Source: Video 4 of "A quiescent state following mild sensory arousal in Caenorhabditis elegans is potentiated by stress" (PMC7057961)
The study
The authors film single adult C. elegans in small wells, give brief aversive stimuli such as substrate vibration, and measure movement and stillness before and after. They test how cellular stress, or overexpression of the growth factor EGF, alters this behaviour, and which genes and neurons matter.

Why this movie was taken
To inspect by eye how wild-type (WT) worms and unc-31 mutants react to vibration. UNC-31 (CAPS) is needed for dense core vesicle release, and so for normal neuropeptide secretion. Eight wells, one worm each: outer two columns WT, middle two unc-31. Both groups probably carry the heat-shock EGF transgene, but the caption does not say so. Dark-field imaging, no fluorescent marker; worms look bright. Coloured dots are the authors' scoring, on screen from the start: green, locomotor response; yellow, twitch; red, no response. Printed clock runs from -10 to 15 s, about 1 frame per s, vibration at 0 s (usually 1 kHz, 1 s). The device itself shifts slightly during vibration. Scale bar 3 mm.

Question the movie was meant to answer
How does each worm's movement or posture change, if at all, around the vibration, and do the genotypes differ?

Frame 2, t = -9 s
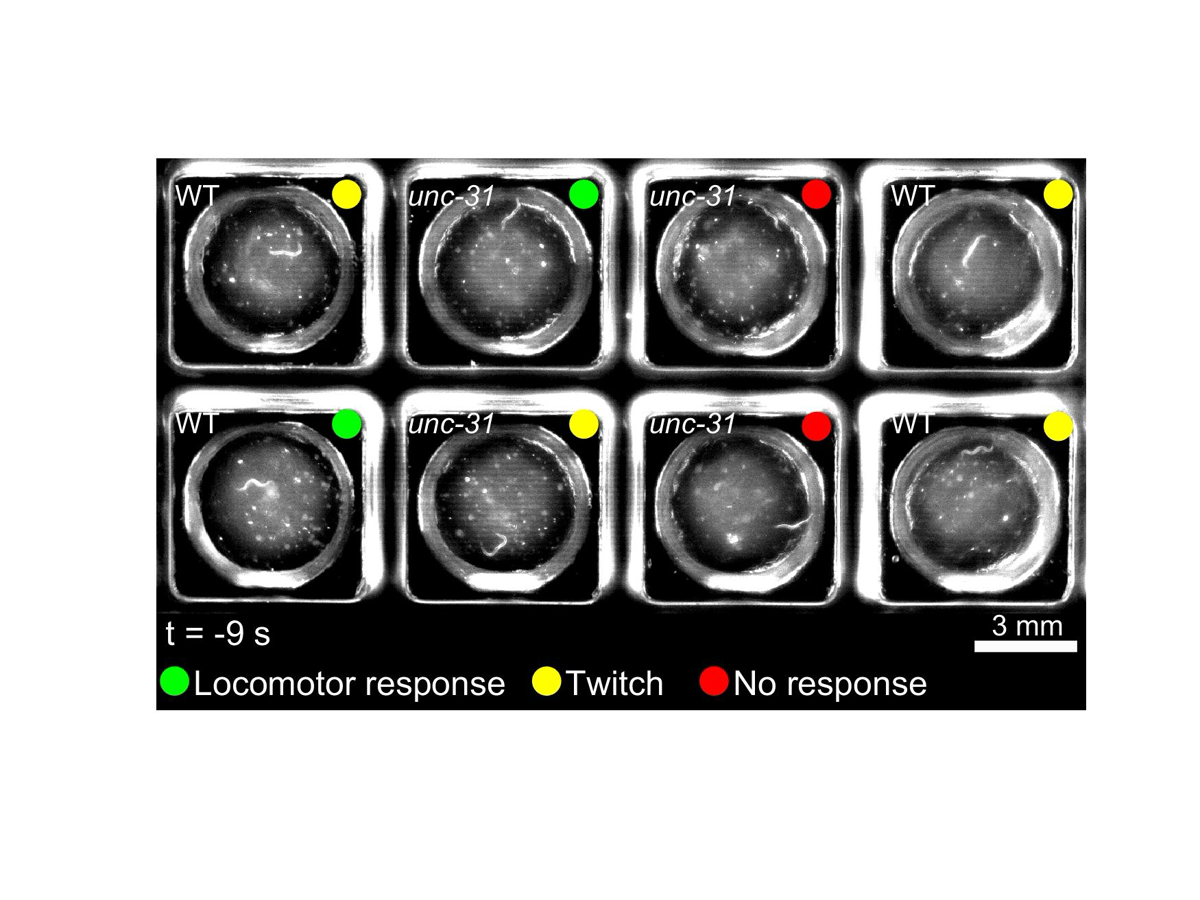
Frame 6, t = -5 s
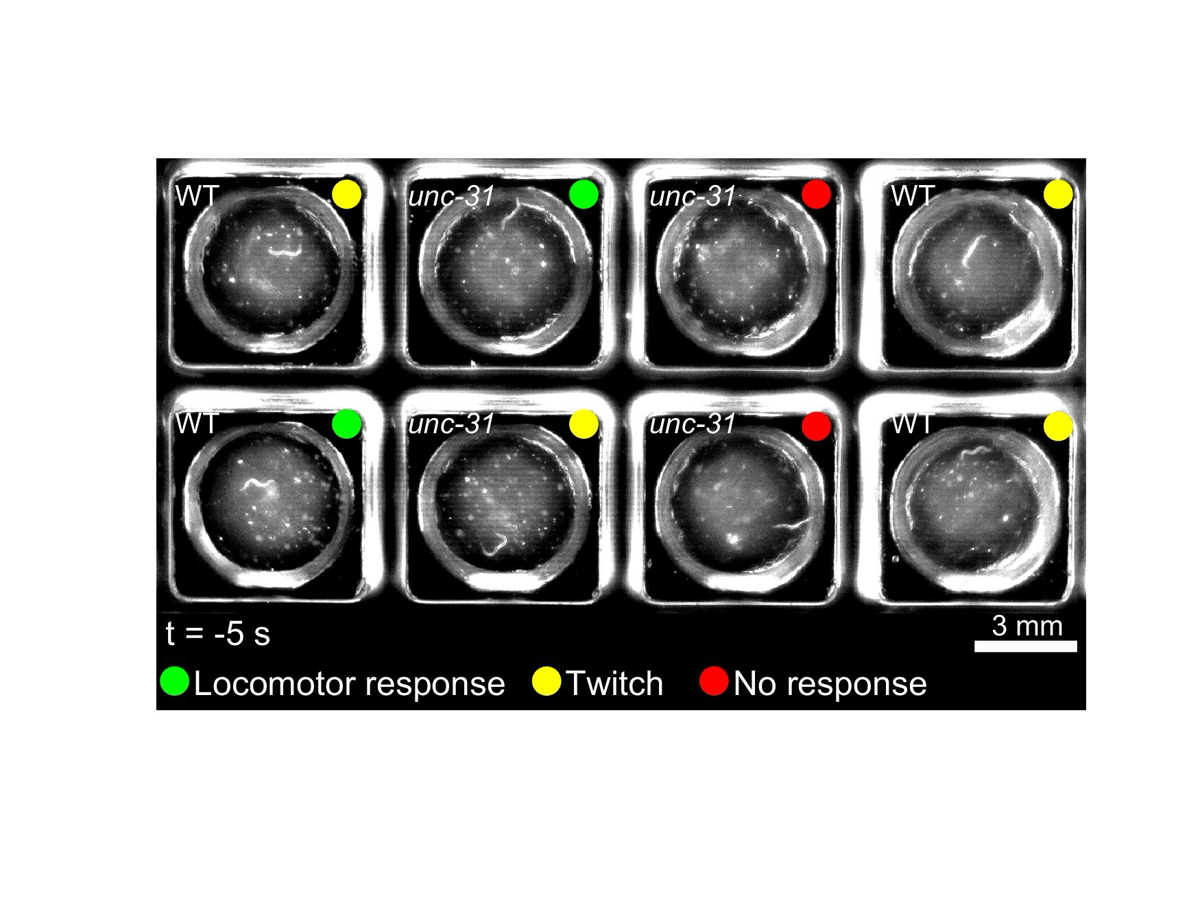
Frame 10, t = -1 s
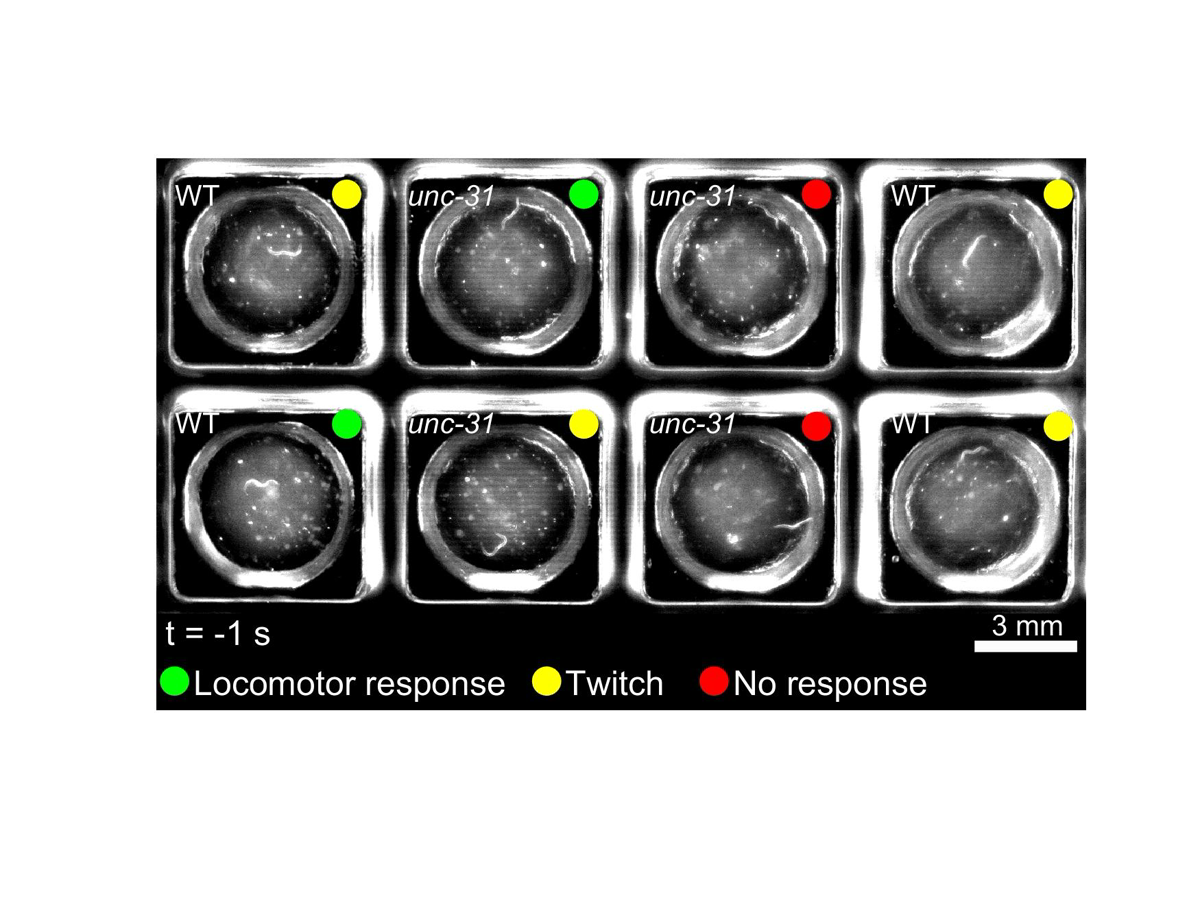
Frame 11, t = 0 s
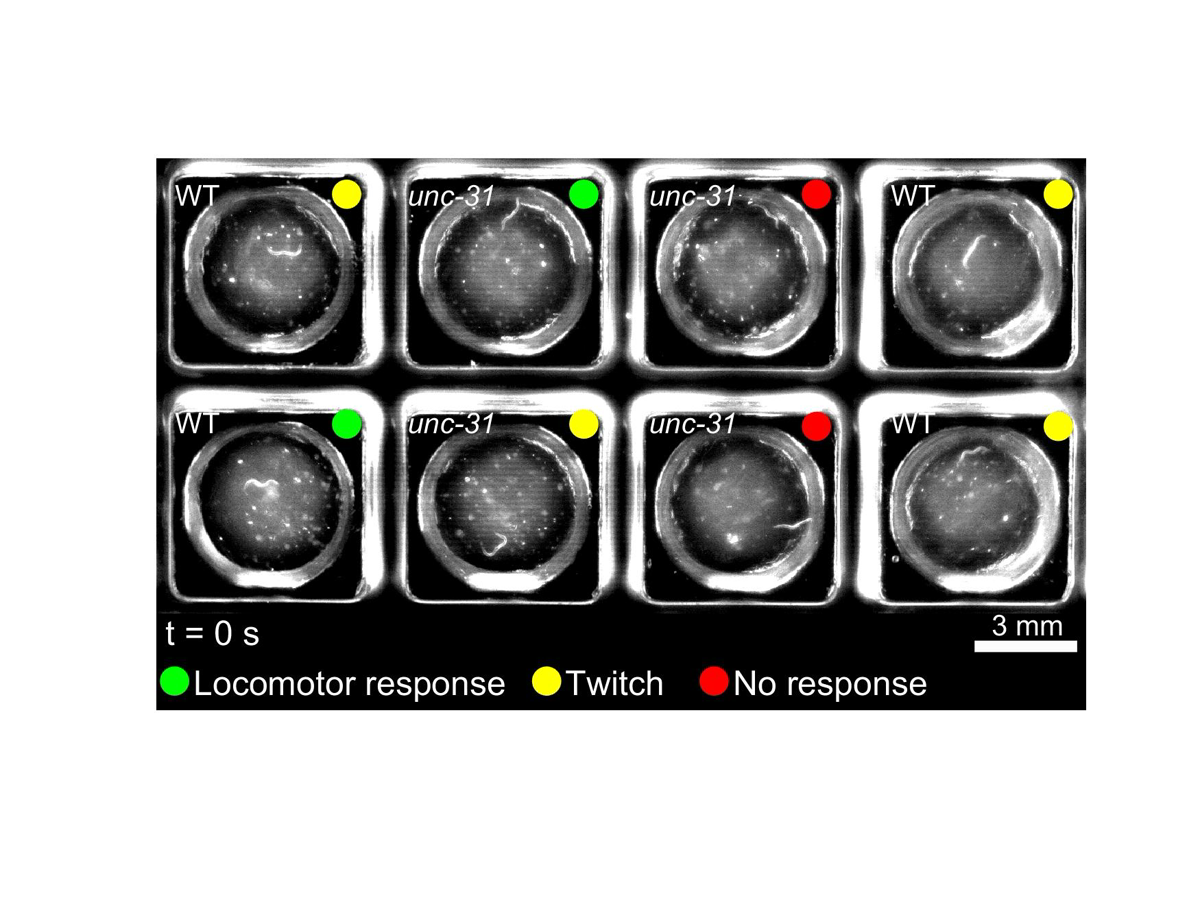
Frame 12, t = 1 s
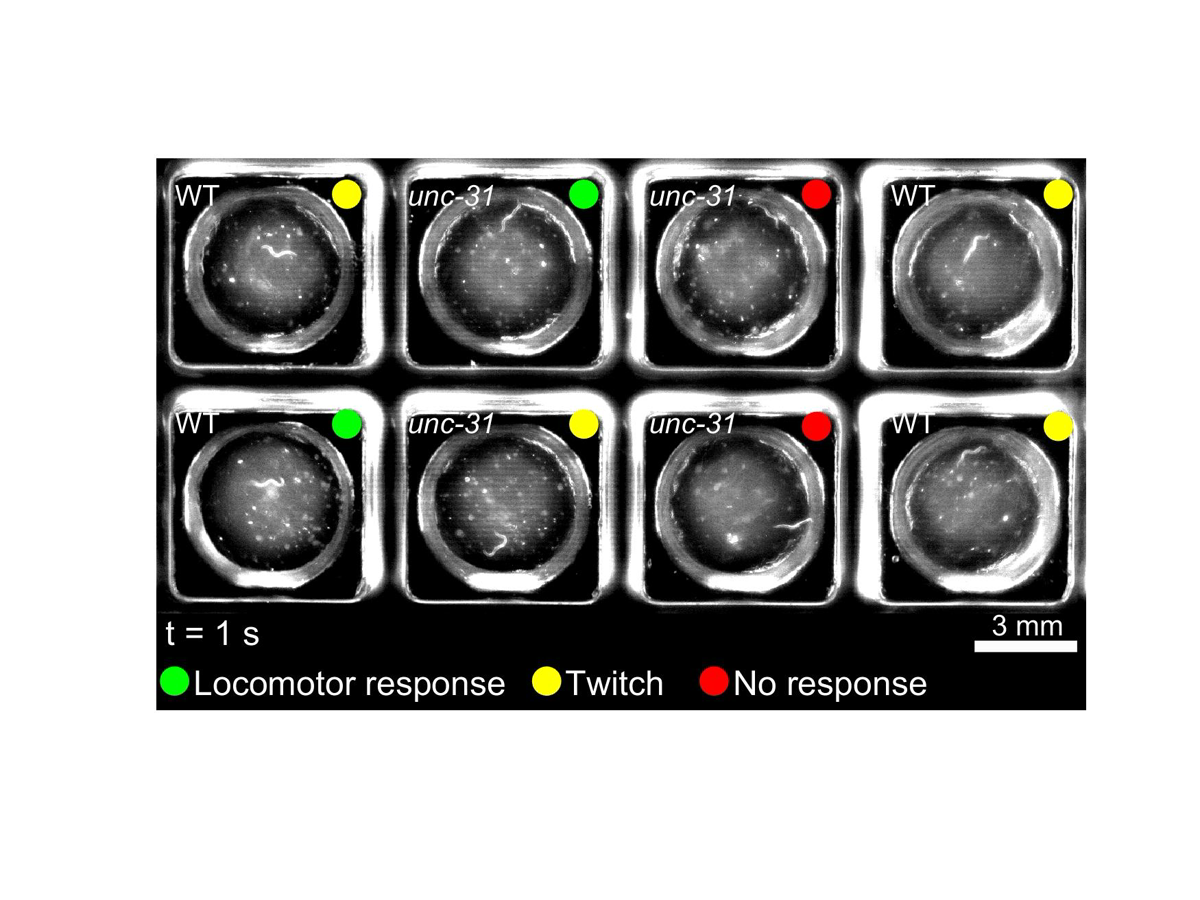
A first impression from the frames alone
WT worms that crept before the vibration are stiller afterwards than at baseline. Frames: both worms shifted along their tracks by roughly 0.1 to 0.2 mm over four seconds before the stimulus. The lower left one responded and crawled until about 4 s, and the lower right one drew in an end slightly at about 1 s. Neither then shows comparable drift up to 15 s. Knowledge: mild mechanical stimuli usually arouse worms, and arousal tends to raise later speed. Inference: the stimulus may trigger a short response and then an active stop that goes below prior activity, possibly through peptides. Fading of excitation alone would predict a return to creeping. Chance pauses in two worms remain possible, and the EGF state is unconfirmed.

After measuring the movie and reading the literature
Jolted worms briefly move, then go still
Two of two named normal worms that were creeping slowly before a one-second vibration moved briefly and were then stiller than before, which fits the freezing behaviour ("post-response quiescence") that the source paper was written to describe, although two worms alone cannot prove the vibration caused it.

What the movie cannot test comes first: there is no mock stimulus, no long baseline and no repeat on the same worms, so the cause of the stillness in these two worms is untested. Both were also slowing before the vibration; the lower-left worm showed no change in the last second and the lower-right almost none in the last three.

The observation itself holds in 2 of 2 named worms. Before the stimulus the lower-left worm slid about 0.07 mm one way and 0.22 mm back, and the lower-right worm withdrew its right end by about 0.15 mm. The plate did not move by more than 0.05 px. The lower-left worm crawled until 4 s and then stopped: changed pixels averaged 33.5 per frame before and 0.1 from 6 to 15 s. The lower-right worm moved slightly at 1 s and fell from 22.0 to 2.9, with slight movement returning from 11 s. Worm-free agar gave 0, and a synthetic half-pixel step gave 54-86 pixels, so creeping at the earlier rate would have been detected. All 4 of 4 wild-type worms were lower afterwards, but so were 3 of 4 unc-31 worms, two of them non-responders. The movie alone therefore shows no genotype difference.

The sequence repeats in 2 of 3 testable movies. Video 1 (UV-treated) has 27 s of no change after the response, against at most 4 s earlier. Video 3 (untreated) has 11 s, against at most 5 s, though its worm began moving a second before the printed stimulus. Video 2 keeps moving.

The explanation is the paper's own subject, post-response quiescence: a brief response, then freezing for tens of seconds, stronger after UV or EGF overexpression. It is plotted for many animals and is lost or reduced without ALA, RIS, EGL-21 or UNC-31. Figs S8d and S9d show wild-type worms that were almost all active going quiet with no rise in activity as a response, nearly the first reader's case. The averages of 1400 wild-type stimuli and a bout simulation (caption and text only) answer the chance and synchrony rivals for the population, not for these two worms. The Video 4 caption says the twitching animals then remain quiescent. The EGF state is inferred from the strain table.

One result does not fit neatly: on agar pads head-movement rather than locomotion quiescence rose. A related response in larval sleep and the RIS stop neuron were already known. The reader's inference is supported because the paper demonstrates it; nothing new is left.

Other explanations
1. Chance spontaneous pause, or a pause already beginning. For: both worms slowed before t=0; 3 of 4 unc-31 worms were also lower afterwards; 25-35% baseline quiescence after EGF. Against: the lower-left worm then crawled and went to near zero for 10 s; 4 of 4 WT fell; the paper's averages over hundreds of stimuli. About 20% lower left, 40-45% lower right.

2. Bout synchronisation: a response merely aligns ordinary bouts. The authors' simulation (Supplementary Discussion 2 / Fig S4) gives a smaller or faster-decaying peak (text and caption read, plotted panel not seen). About 5%.

3. Fading excitation only. Predicts a return to creeping; the lower-left worm did not return within 15 s, though it had slowed beforehand. About 5%.

4. Artefact (device shift, repeated frames, compression). Registration within 0.05 px; another well still changes in the same later frames (unc-31 upper left, 23 px at t=6, 20 px at t=11). Under 2%.

5. Sleep rebound. The paper argues against it: no loss of arousability, no homeostatic scaling. Untested here.

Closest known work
Nearest: PMC7057961 (opened; most of the text, Figs 1, 2, 4, 5, 6, S7-S9): same behaviour, assay and movie. Nothing is left as new.

PMC4273442 (opened, passages): in L4 lethargus a weak 0.4 s 1 kHz vibration gives brief backing and then a longer quiescent bout; outside lethargus it raises forward movement. Same form, but a larval sleep state and NPR-1 dependent; the source paper could not replicate that rise.

PMC6736843 (opened, passages): RIS is a locomotion stop neuron using GABA and FLP-11; RIS-driven stopping persisted in unc-31, which sits awkwardly with UNC-31 being needed for PRQ. Optogenetic drive, not vibration.

PMC8932558 and PMC7100941 (search openings only): escape responses and arousal, not freezing as far as the openings show.

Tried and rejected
Device drift: rejected. Threshold of 25 grey levels: too coarse for the lower-right worm's creep, so 12 was used with a noise floor and synthetic shifts. Whole-frame counts in Videos 1-3 were contaminated by text overlays (spikes near 2900 px), so I re-measured inside the arena away from text. Size and end positions of the lower-left worm depend on contrast (right end dim before t=4), so I relied on change counts and the centroid trend. Genotype contrast within this movie: not supported by my counts (4 of 4 WT lower, 3 of 4 unc-31 also lower) and not claimed.

